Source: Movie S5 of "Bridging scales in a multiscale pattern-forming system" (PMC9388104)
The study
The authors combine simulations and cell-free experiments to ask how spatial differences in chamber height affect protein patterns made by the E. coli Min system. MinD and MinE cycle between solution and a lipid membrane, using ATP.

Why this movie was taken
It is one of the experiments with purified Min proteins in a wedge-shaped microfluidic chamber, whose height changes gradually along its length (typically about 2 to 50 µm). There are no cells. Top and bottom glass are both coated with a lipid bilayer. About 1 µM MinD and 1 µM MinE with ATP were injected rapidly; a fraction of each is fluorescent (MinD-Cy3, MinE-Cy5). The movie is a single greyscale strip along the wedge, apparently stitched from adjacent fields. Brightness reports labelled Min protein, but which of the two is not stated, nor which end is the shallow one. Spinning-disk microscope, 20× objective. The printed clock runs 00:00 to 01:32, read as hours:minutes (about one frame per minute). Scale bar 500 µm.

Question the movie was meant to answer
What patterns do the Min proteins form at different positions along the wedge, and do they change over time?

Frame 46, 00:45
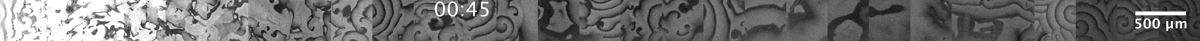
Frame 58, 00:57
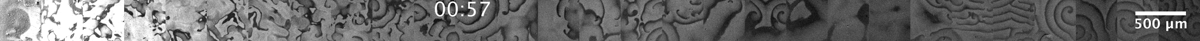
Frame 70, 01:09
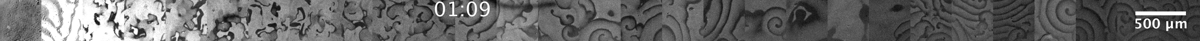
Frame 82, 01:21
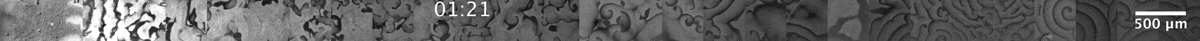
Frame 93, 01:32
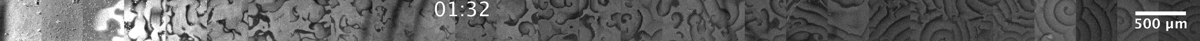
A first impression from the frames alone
A quiescence edge moves inward through fixed-height membrane, preceded by disorder and then bands. Seen: protein-rich domains at the extreme end shrink to arcs and vanish by about 01:06. The next field goes from fragments to aligned bands, which retreat by 01:21. The field after that repeats fragments, bands, lobes and near-even signal by 01:32. The same sequence in successive fields suggests that a slow control parameter crosses thresholds one place after another. Height does not change, so it cannot be the only cause. Inference: a drifting MinE/MinD ratio, lateral protein redistribution, or local loss of ATP or bilayer quality near the chamber end.

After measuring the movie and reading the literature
Protein waves die inward from the shallow end
In three of four filmed wedge chambers, bacterial Min protein waves fade or stop first at the shallow, open end and then progressively further in, although chamber height does not change; the cause was not tested.

The cause cannot be tested in these movies: shallow end and open outlet always coincide, the end is display-saturated, and three of the four strips are single-channel. What follows is first what is seen.

In Movie S5 the shallow end loses its pattern and the loss moves inward. A grey disc appears in the first field by about frame 50 and the field is empty by about 01:06; the second empties by frames 84-86; the third is incompletely empty at the end. The edge advances about 20 µm/min from 58 to 86 min, pausing at a field seam. Later frames defeat the tracker. The quiet membrane is in focus, with a steady mean. Frame correlation alone proves nothing, since the deep-end spirals correlate almost as well and are plainly still there. Disorder followed by bands is seen in two of three S5 fields; band order in the third field is brief.

Loss begins at the same end in S6 and S7, 2 of 3 other movies. In S6 decay is ordered inward over nine of ten positions bar one small reversal; in S7 only within the first field, the second being disordered and blurred by a glow. Movie S3 fades at its shallow edge but does not arrest.

My best guess, at about 0.5, is a chamber-end effect. The Methods state that the low-height edge was left open, and the first reader's list did not name this outlet. But a dark band seen in S5 arrives half an hour after quiescence starts, the S6/S7 glow also comes late, and stripe directions do not match a simple outward flow. The main rival, at 0.25, is redistribution of MinD and MinE as in the paper's theory; the two-colour movie hints at relatively more MinE at the shallow edge, but its display scaling changes. Exhaustion of ATP everywhere is unlikely. Height alone is not enough, because the same places patterned for 55-80 min.

The paper plots the grey end at 80 minutes in Fig. S3 and reports disorder invading from low to high heights, but no passage I read mentions the arrest. Figs S2 and S4 stop too early to show it. What is left as new is the arrest behind the disorder, with one measured speed and recurrence in two further chambers. A sealed wedge in two unsaturated colours would decide.

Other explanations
1. MinE:MinD or total-density drift by lateral redistribution (the paper's theory), 0.25. For: regional densities set pattern type; the only two-colour movie, S3, has MinE/MinD display ratio at the shallow end relative to mid-wedge rising 0.79 to 1.02. Against: S3 display scaling changes mid-movie, S3 does not arrest, other movies are single-channel.
2. Bilayer or light damage, 0.1. For: bumps and specks in the quiet zone. Against: specks also lie ahead of the front. Untested.
3. ATP exhaustion throughout, 0.05. Against: the rest of S5 patterns to 92 min; isolated chambers with the same ATP/PEP/PK were filmed after about 1 h (PMC5217063). Local ATP loss belongs to the best guess.
4. Focus drift, unlikely in S5: fine fixed grain is resolved. Not excluded in S6/S7, where the glow blurs the end.
5. Sampling alias, unlikely in S5: the pattern itself disappears and the mean is steady. Texture correlation alone would not exclude it.
6. Height alone, not sufficient: the same places patterned for about 55-80 min first.
Unlisted causes, about 0.1.

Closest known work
Nearest: PMC9388104 (opened, source), which shows the same strip with disorder spreading from low to high height. New here: the arrest behind the disorder, its speed in S5, and recurrence in S6 and S7.
PMC8175580 (opened at passages): flat chambers, pattern type by height; snapshots 30 min after injection; no arrest front in passages read.
PMC5217063 (opened at passages): valve-isolated chambers still filmed after about 1 h; closed, no front in passages read.
PMC9883515 (opened at passages): imposed flow aligns fronts perpendicular to flow; our stripes match this in one S5 field but not in S5 field 1 or S6.
PMC4801307 (not openable): title concerns cytoplasmic MinD depletion. My memory that flow-cell work from that laboratory shows patterns changing as protein depletes is an unchecked lead.

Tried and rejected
Diffusion from the field border with x ~ sqrt t from time 0: edge 0.17 to 0.81 mm between 58 and 86 min does not fit; a distant source is not excluded by shape but needs an implausibly large diffusivity (own arithmetic). Frame correlation and low activity as stand-alone signs of arrest: rejected, because right-end spirals give 0.4-0.7 correlation and activity 311 to 69 and 242 to 79, while clearly present. Bright-pixel fraction: rejected for saturation. Late S5 dark band as cause: rejected on timing. Flow alignment as support: dropped, stripe directions conflict. S3 activity: unusable. Searches on depletion, drying and salt gave no direct precedent.

